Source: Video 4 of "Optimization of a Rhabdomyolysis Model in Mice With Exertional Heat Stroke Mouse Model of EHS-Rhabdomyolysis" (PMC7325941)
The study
The authors set up a mouse model of exertional heat stroke (EHS; forced running at 39.5°C, 65% humidity until exhaustion or a core temperature of 43°C). They compare it with classical heat stroke (CHS; same heat, no running), sham heat exercise (SHE) and sham heat rest (SHR), and examine skeletal muscle and other organs.

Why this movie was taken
It is one of four intravital 2-photon recordings, one per group, of exposed calf muscle in living, anaesthetised male wild-type C57BL/6 mice. The file has no group label; from the order in which the paper lists the videos it is probably the EHS mouse, but this is not certain. Fluo-4AM, injected into the tail vein 6 h after heat stroke onset, reports intracellular calcium (green, brighter when calcium is higher). Rhodamine B-dextran labels blood vessels (red). Single panel; the printed clock runs from 0 to about 8 min 51 s over 100 frames. Scale bar 10 µm.

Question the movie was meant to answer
What does the calcium signal in the skeletal muscle of this group look like, and does it change during the recording?

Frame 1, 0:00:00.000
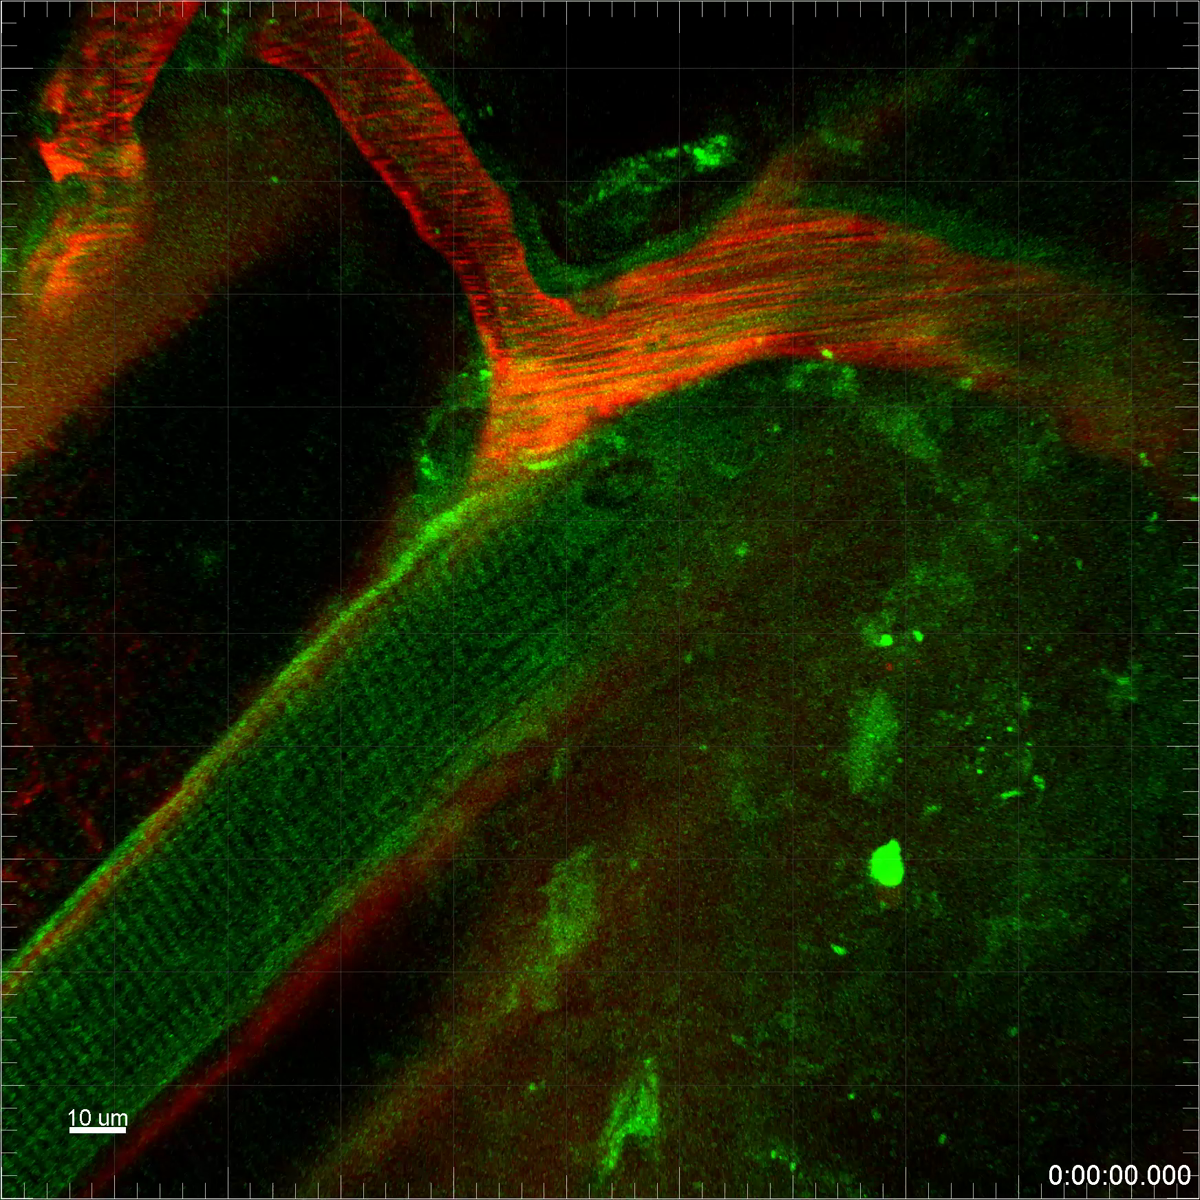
Skeletal muscle fibres keep resting cytosolic calcium near 100 nM. Excitation opens ryanodine receptors (RyR1) in the sarcoplasmic reticulum, the released calcium triggers contraction, and SERCA pumps it back using ATP. Heat and exhaustive running can make RyR1 leak and drain ATP; sustained calcium then activates proteases, overloads mitochondria and can drive rhabdomyolysis. The recording asks whether fibre calcium is raised or unstable some hours after the insult, in what is probably the EHS animal.

At this moment the best-resolved fibre, about 35 µm wide, holds a modest, fairly even Fluo-4 signal with regular cross-striations, so its sarcomeres remain ordered here and no local calcium wave or contraction clot is evident. The broad neighbouring area is patchier, perhaps another fibre cut obliquely. Much stronger Fluo-4 comes from small spots and one compact body 6–8 µm across, possibly a calcium-loaded interstitial, immune or dying cell. A cell beside the vessel branch surrounds a dark oval, probably its nucleus.

Rhodamine-dextran fills a branching microvessel too wide for a capillary; streaks across its lumen suggest blood cells moving during the scan, hence perfusion. Fainter dextran signal borders the fibre, from capillaries or possibly leaked plasma. Fluo-4 brightness also depends on dye loading, so one frame cannot establish whether calcium is abnormally high.

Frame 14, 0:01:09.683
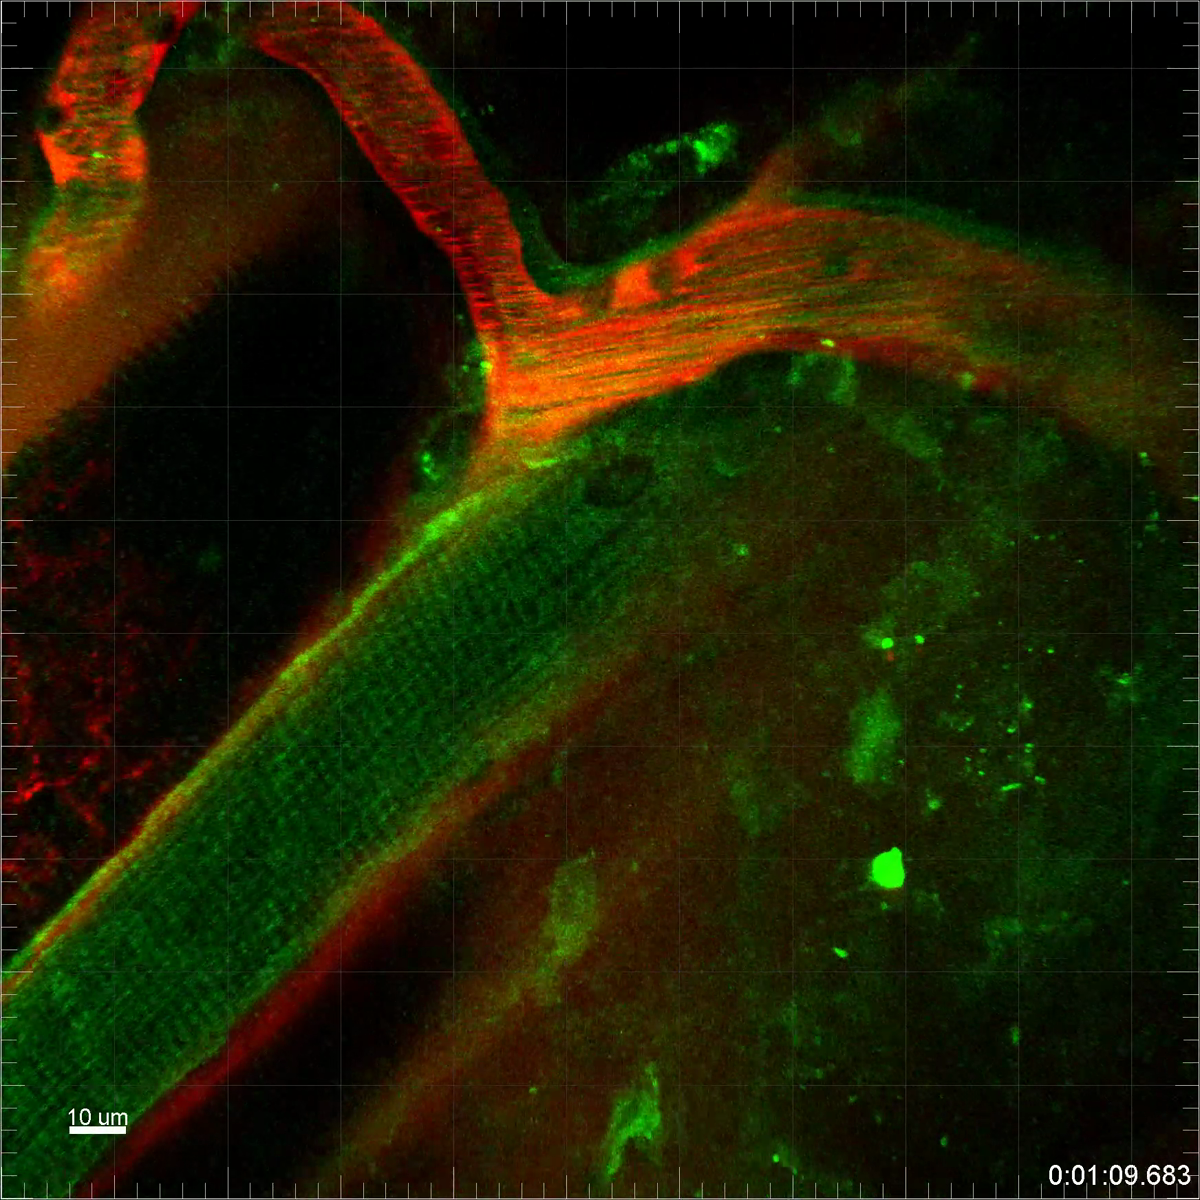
The clearest activity is in the blood, not the muscle. Dextran-excluding bodies about 6–8 µm across now sit in the slow layer along the wall facing away from the fibre, beside the vessel junction, separated by bright plasma. Red cells in the central stream are smeared into streaks by the scan, so bodies that keep a rounded outline must be moving much more slowly. They are probably leukocytes rolling on or adhering to the endothelium, as happens in inflamed venules. One notch at the branch corner recurs and may be an attached cell or a bulging endothelial nucleus; a neighbour about 20 µm farther along holds the same place from 0:59 to 1:09, so it has at least paused. A Fluo-4-bright streak and later a bright compact body also appeared briefly in the lumen, probably dye-loaded blood cells passing through.

The muscle fibre keeps its striations, about 2.9 µm apart, with only a slight Fluo-4 rise and no wave or contraction. Outside the vessels, dextran signal has begun to creep up along the fibre border and in a broad strip of tissue beside the narrow branch. Early plasma leakage would explain this, though the change is still small.

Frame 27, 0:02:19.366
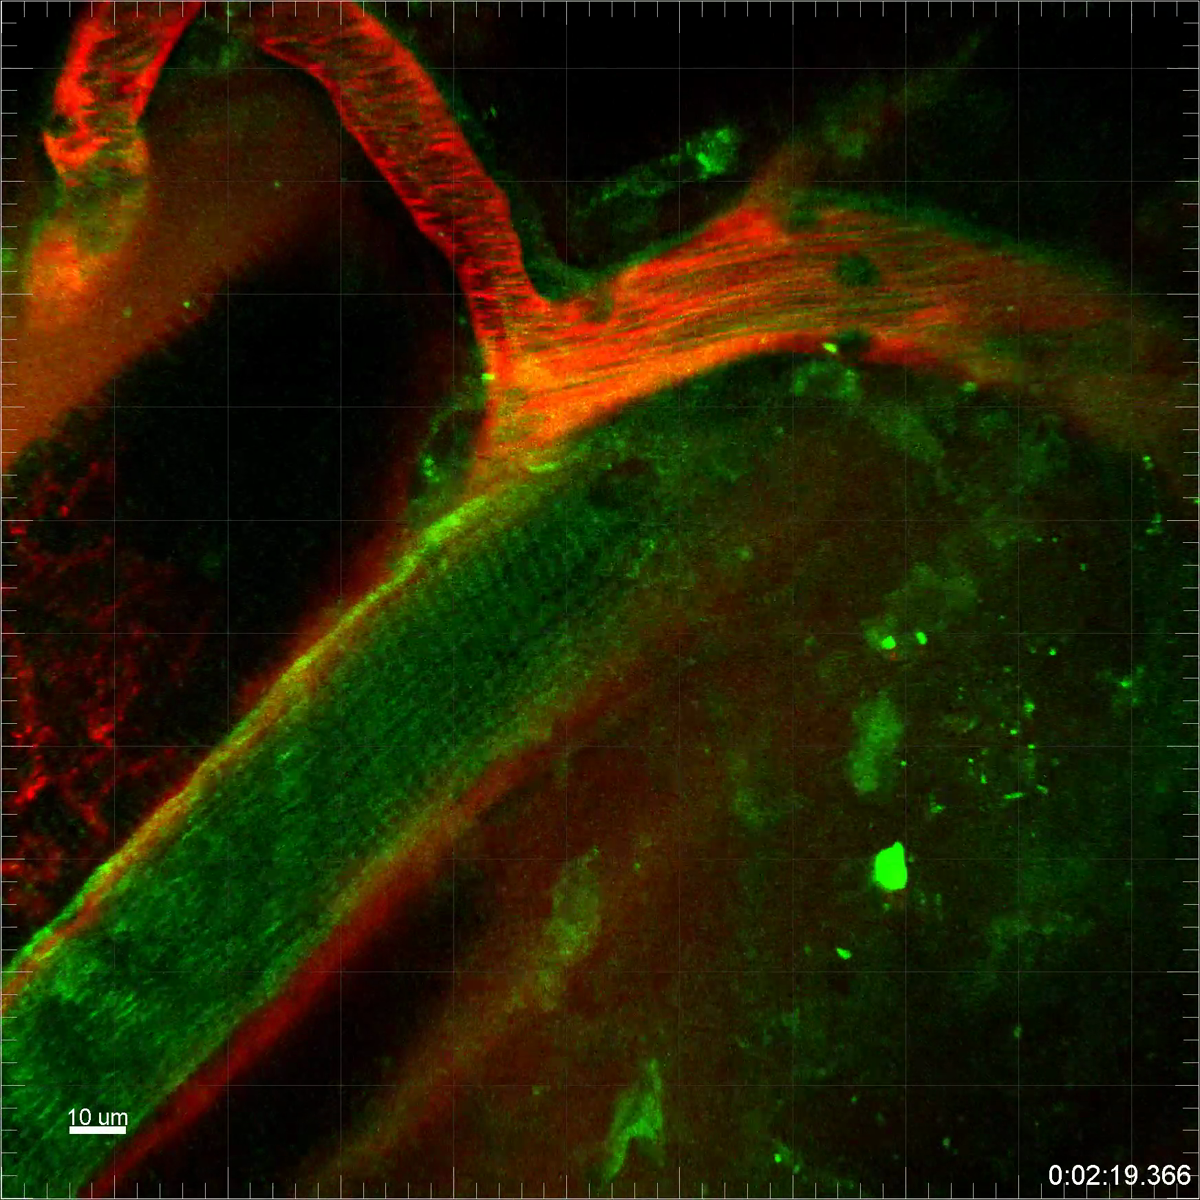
A disturbance has entered the fibre from the end farther from the vessel junction. Fluo-4 begins to rise there at about 1:25, and by 2:19 the change reaches some 70 µm along the fibre toward the junction. Behind this front the 2.9 µm striations give way to coarser, mottled streaks; ahead of it they remain. Neighbouring muscle does not brighten, so a gain increase is unlikely. RyR1 leak or weak SERCA clearance with local contraction would fit, since normal twitch transients last well under a second. A tilt of the fibre into a new focal plane could contribute, because its border changes shape too.

In the vessel, the neighbour of the corner body held its place until 2:03 and was gone by 2:09, which suggests a leukocyte that adhered for about a minute and released. From 2:09 another rounded body with faint Fluo-4 moves along the fibre-side wall at about 2 µm/s, a rolling speed, while a third stops inside the lumen. Streaked blood shows that flow continues.

Dextran keeps rising in the tissue strip beside the narrow branch, now about 40% above the start, and a tiny Fluo-4 punctum has appeared at that strip's border.

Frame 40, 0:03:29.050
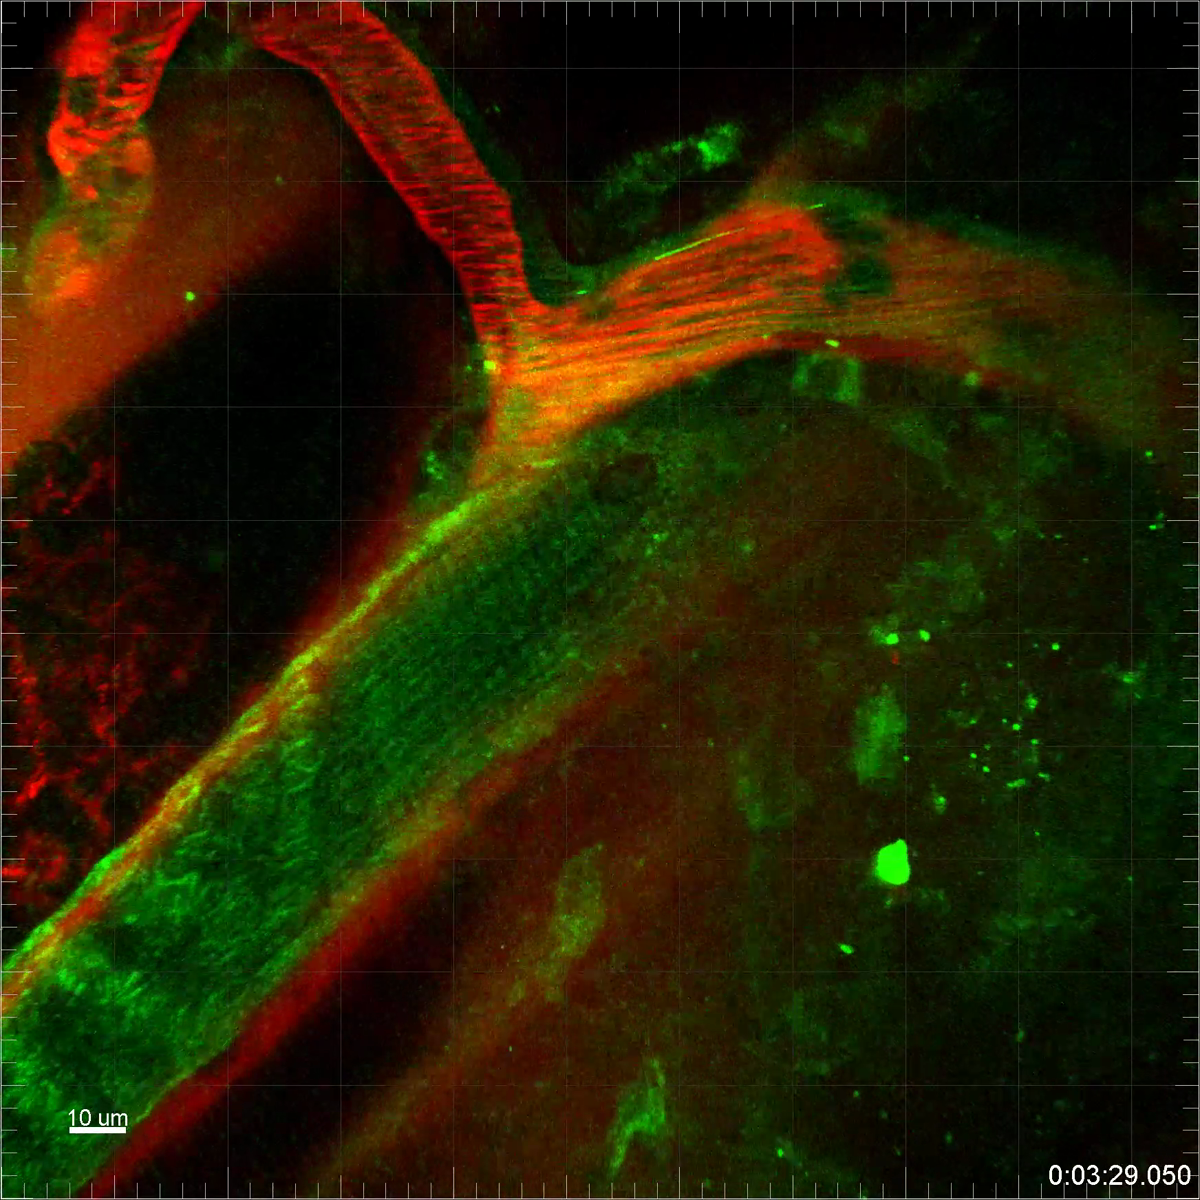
Blood cells are accumulating into a cluster on the vessel wall. The rounded, dextran-excluding body that lay well inside the lumen at 2:19 holds nearly the same place throughout, so it is arrested, probably on wall just outside the focal plane. From about 2:40 others settle between it and the wall facing away from the fibre, and by 3:29 they form a clump about 15–18 µm across, reaching roughly halfway into the lumen. Faint Fluo-4 and cell size suggest leukocytes, though platelets or an early thrombus could contribute. Dextran-bright plasma with few red cells collects beside the clump, implying sluggish local flow, while streaked red cells still pass along the fibre side. The rolling body there had gone by 2:30.

Meanwhile plasma dextran is building up outside the vessels. The tissue strip beside the narrow branch is now about 1.7 times as bright as at the start, and the meshwork and fibre border brighten with it while the lumen does not. Vascular leakage is the likeliest cause.

In the fibre, the Fluo-4 disturbance advances to about 90 µm by 3:00, and wavy bands with a ruffled border appear behind it. This fits locally contracted, disordered myofibrils; fibre tilt remains possible.

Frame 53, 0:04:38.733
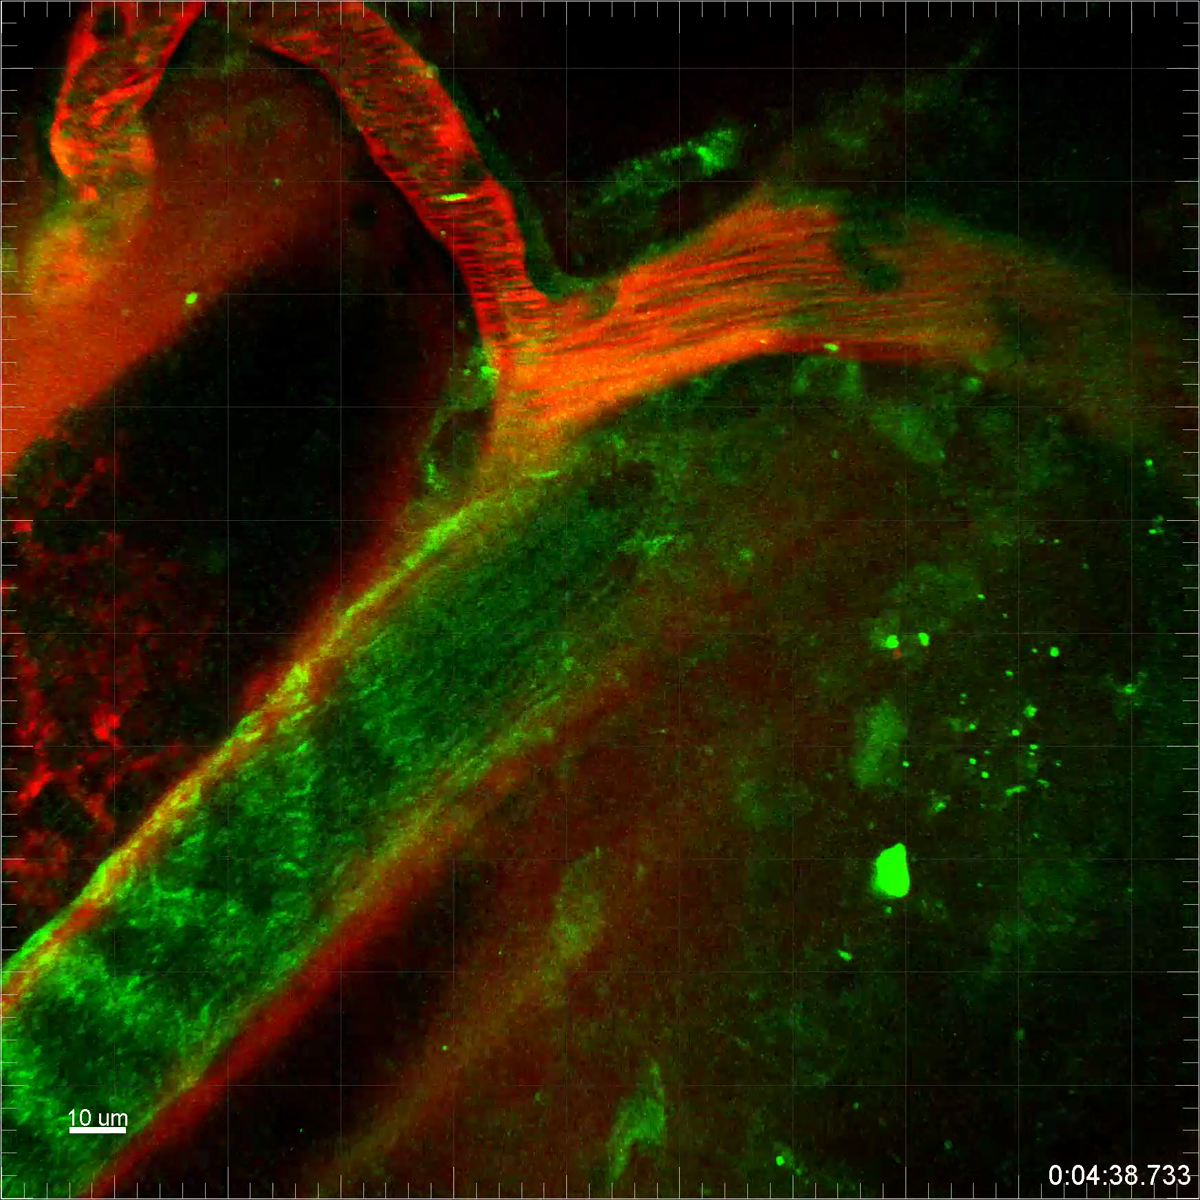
The blood-cell clump on the vessel wall is turning over and loosening rather than growing into a plug. From 3:40 to 3:50 a rounded body rolls into its junction-facing side, slowing from about 1.5 µm/s as it arrives. By 4:39 the clump is a narrower, elongated group, and the plasma-rich pocket beside it is again crossed by red-cell streaks, so local flow has recovered. Loss and replacement of members favours reversible leukocyte adhesion over a consolidating thrombus. A brightly Fluo-4-positive cell touches the corner body at 4:22 and is gone at the next scan, so not every contact holds.

Leakage continues: dextran in the strip beside the narrow branch has about doubled since the start, along with the perivascular tissue. The Fluo-4 punctum at the strip's border stays in place and grows to about 2 µm.

In the fibre, the disturbance reaches about 100 µm toward the junction at 4:17. Behind it Fluo-4 splits into bright patches separated by darker gaps, and the patches keep brightening. Its advance since 1:25, averaging about 0.5 µm/s in uneven steps, is far slower than a twitch or a typical calcium wave. Spreading calcium overload with contraction, or buckling through focus, would fit.

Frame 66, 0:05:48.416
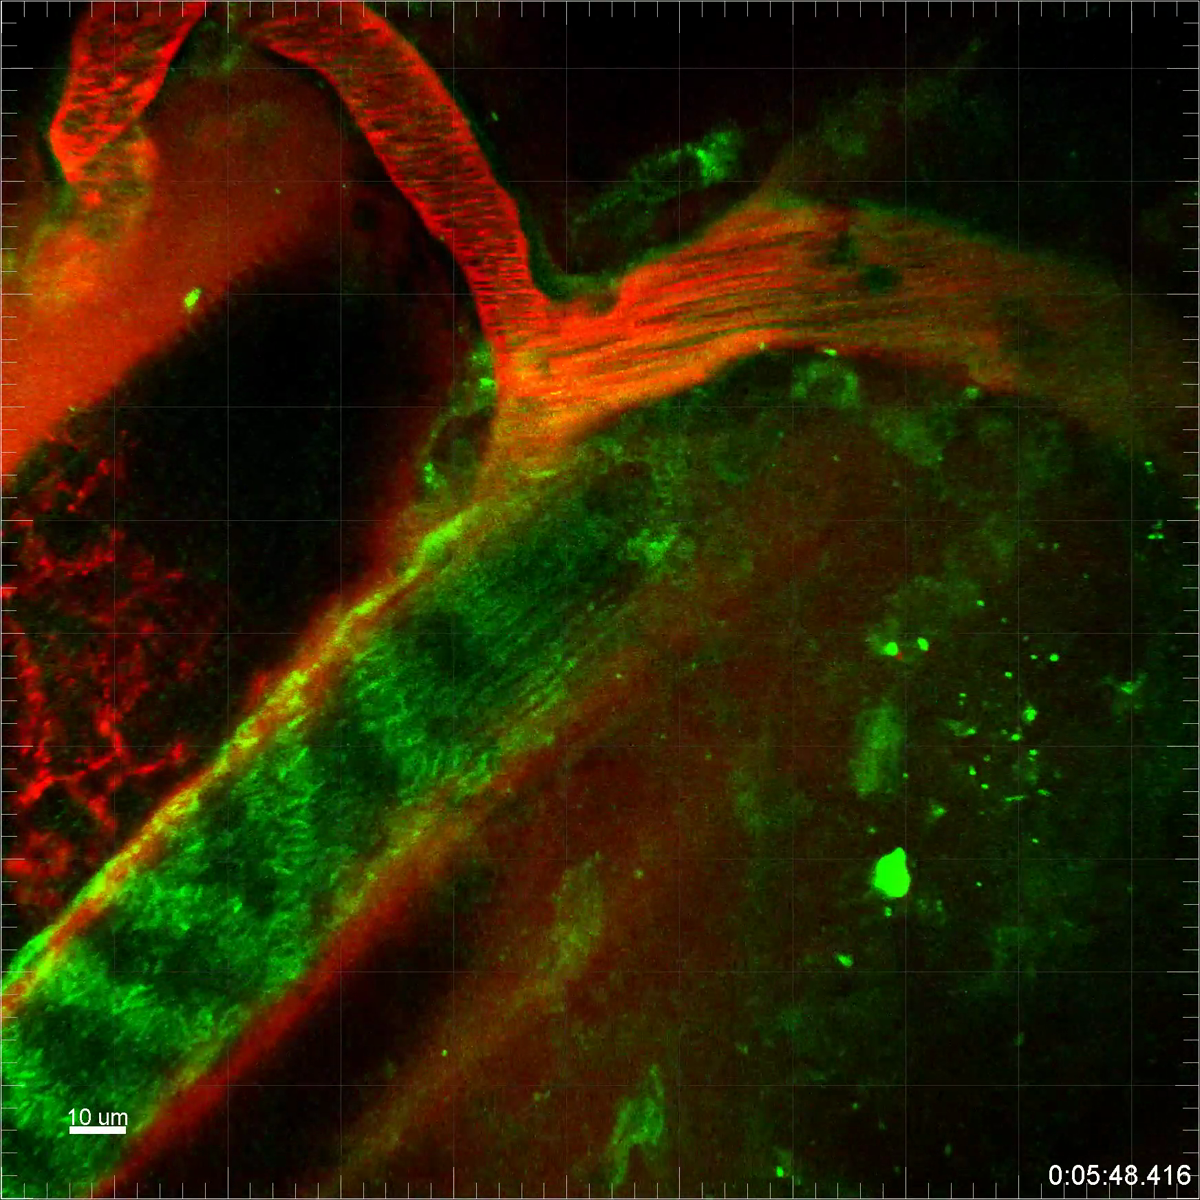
Leukocytes are probably rolling through this vessel and pausing on its wall. A rounded, dextran-excluding body leaves the narrow branch at 4:44, enters the junction and, from 4:49 to 5:11, moves along the wall facing away from the fibre toward the clump at about 1.7 µm/s. A second takes a similar path from 5:22 to 5:43, faster, at about 3 µm/s. Their direction suggests that blood leaves the narrow branch through the wide segment, as in a collecting venule. The clump shrinks to two small separate bodies with streaked blood between them, so a consolidating thrombus is less likely.

Dextran outside the vessels still climbs, to about 2.3 times its starting level in the strip beside the narrow branch, while landmark cells shift by only a micrometre or two. Leakage therefore explains it better than focal drift. The Fluo-4 body at the strip's border grows to about 3 µm without moving.

The fibre's Fluo-4 pattern sharpens into alternating bright and dark patches, with a new dark patch in the stretch nearer the junction. The original striations do not return; bright patches now show coarser, oblique streaks. Uneven calcium with local contraction is possible, and buckling remains an alternative.

